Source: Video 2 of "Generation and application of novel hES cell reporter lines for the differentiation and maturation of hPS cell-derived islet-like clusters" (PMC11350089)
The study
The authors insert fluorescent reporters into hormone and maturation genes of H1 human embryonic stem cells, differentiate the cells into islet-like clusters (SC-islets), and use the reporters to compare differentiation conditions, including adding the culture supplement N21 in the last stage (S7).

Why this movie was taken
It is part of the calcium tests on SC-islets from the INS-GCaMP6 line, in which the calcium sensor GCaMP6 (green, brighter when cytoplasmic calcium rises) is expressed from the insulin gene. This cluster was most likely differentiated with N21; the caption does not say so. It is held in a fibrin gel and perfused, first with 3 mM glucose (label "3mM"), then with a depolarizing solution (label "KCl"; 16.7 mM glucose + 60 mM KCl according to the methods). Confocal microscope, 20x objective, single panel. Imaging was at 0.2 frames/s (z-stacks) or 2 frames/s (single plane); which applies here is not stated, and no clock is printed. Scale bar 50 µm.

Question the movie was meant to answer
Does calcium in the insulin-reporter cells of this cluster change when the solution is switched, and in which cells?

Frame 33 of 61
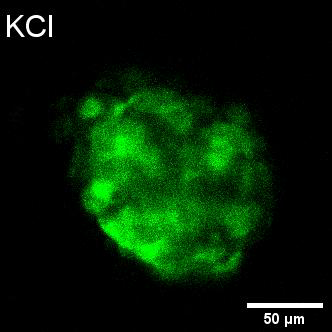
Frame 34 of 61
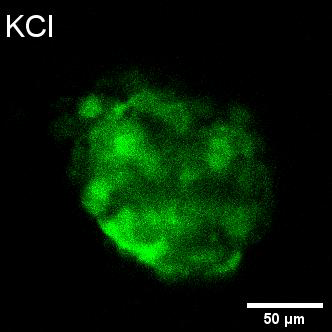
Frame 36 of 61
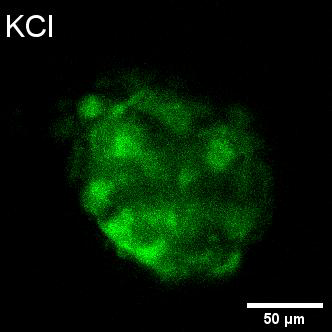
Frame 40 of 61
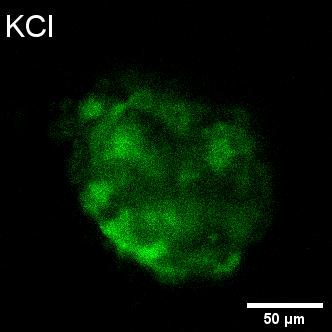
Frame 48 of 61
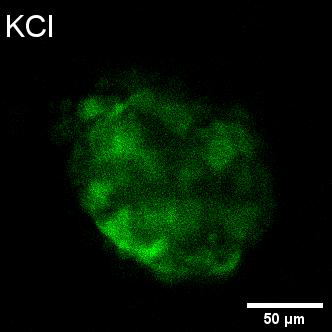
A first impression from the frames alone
One cell keeps flaring during depolarization while neighbours stay on a smooth plateau. Seen in the full sequence: flares at frames 39, 43, 46 (weaker), 49 and 51; the contact sheets show it clear at 49 and weak at 50. The spacing of 4, 3, 3 and 2 frames may be shortening, but flares this brief are undersampled. Established: high potassium should hold the membrane depolarized, leaving little room for ordinary action potentials. Inference: calcium-induced or IP3-driven ER release is a good candidate, as is incomplete local depolarization. The same cell was bright at frames 1-13 and mostly dim by 14-17, so its calcium may switch between states.

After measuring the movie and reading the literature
One cell keeps flaring under high potassium
In one lab-grown islet cluster held in a high-potassium solution, which normally raises calcium steadily, 1 of 28 cell-sized spots measured kept dropping to near its resting signal and flaring again, while most others declined smoothly; why it does so was not tested.

The cause is untested: there is no voltage record, blocker, cell-type stain or proof of the bath potassium. What can be checked is whether the flares exist, and they do, in one cell.

High potassium should hold islet cells depolarised, so calcium should jump and then sag. Most of this cluster does that. One rounded cell at the lower right peaks with the others at frame 33, drops fast, then flares at 39, 43, 49 and 51 with a shoulder at 46-48. Heights are 10 to 37 grey levels above adjacent frames against pixel noise near 0.7. Of 28 cell-sized spots it is the only one with strong flares, 0.30 relative variation. Two dim spots score about 0.12 and a left-edge spot 0.09, so "neighbours stay smooth" holds for most, not all.

Focus or debris is a poor account: the outline keeps its place, all four sides brighten together, and image shift is within about 0.6 pixel in frames 37-52. Five events cannot show shortening intervals.

Between flares the cell falls near its own 3 mM low state, but only after correcting for surrounding glow. The raw troughs are 36-45 against 23; five surround rings and two corrections put them within about 7 grey levels of that state. The cell had also switched from bright to dim at 3 mM, pulsed once at frame 25, and became steadily bright again from about 54. Eight of the 28 spots were active at 3 mM, yet for example the upper-left cell became smooth in KCl.

Near-returns argue against steady channel entry in this cell. Store release and intermittent entry remain about equally likely to me. Brightness falls after about frame 52 in both movies while the label still reads KCl, so the label does not prove the bath. The sensor plasmid is GCaMP6s, a slow variant (established knowledge), so the one-frame falls suit the 5 s frame interval better than 0.5 s (inference).

The other movie has no such cell, 0 of 43 spots, but it was also quiet at 3 mM. The paper shows this cluster as two snapshots in Fig 5G, counts responders in 5H and plots smooth per-islet averages of other data in Fig 4O; the passages read and Figs S4-S5 do not mention flares.

The nearest opened paper reports SC-islet cells oscillating in low glucose. What is left as new is one such cell pulsing during 60 mM KCl, found after a limited search. It is a modest lead that averages and responder counts would hide.

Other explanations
1. Intermittent voltage-gated entry or uneven potassium, about 40%. For: the cell was already active at 3 mM; signal falls in both movies after about frame 52 although the label stays KCl; weak fluctuation in up to three other spots. Against: early rise with the rest; most neighbours smooth.
2. Focus, z motion or debris, about 4%. Against: fixed outline, small shift, no matching change nearby.
3. Damaged cell, about 10%. For: moderately bright after frame 54. Against: falls to near its low state within one frame at 44, 50 and 52.
4. Bihormonal or other endocrine identity: a modifier of either mechanism. The paper counts insulin/glucagon double-positive cells; this cell was not stained.
5. Shared network signal. Correlation with the upper-right spot is 0.50-0.68 depending on the disc, but shifted controls reach 0.57 for one disc and 0.47 for another, and unrelated spots reach 0.91 on 14 points: not distinguishable from chance.

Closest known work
Nearest: PMC9287162 (passages opened): in stem-cell-derived islets a subset of cells oscillates in low glucose with little change in high glucose. Same: spontaneous heterogeneous oscillation of single SC-islet cells. Left as new: one such cell pulsing during 60 mM KCl.
PMC12109991 (review, passages opened): store release in beta cells often appears as large brief spikes. Same: candidate mechanism; differs: no matching case of flares in high KCl in the passages read.
PMC8804533 (passages opened): 30 mM K+ increases whole-cell oscillation in arterial muscle. Same: oscillation under maintained potassium; differs: smooth muscle.
PMC4747524 (passages opened): neurons show peak and smooth decay under maintained K+, like most cells here.
PMC11952499 (passages opened): islets under 40 mM KCl, and thapsigargin with diazoxide; no single-cell KCl flares in the passages read.
PMC4390334, PMC9428245, PMC3554663 (passages opened): no match.

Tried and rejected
Drift and focus: shift too small, outline fixed. Noise: flares are at least 10 times pixel noise. Global brightness jumps: rest of tissue declines almost smoothly, correlation 0.34 on 14 points. Partner cell: chance level. Shortening intervals: unsupported. "All neighbours smooth": narrowed, since up to three other spots fluctuate weakly. Full return to rest: narrowed to near rest, dependent on the surround correction. One script had a reshaping error in its cubic-fit maps; those maps are discarded and replaced by checks.

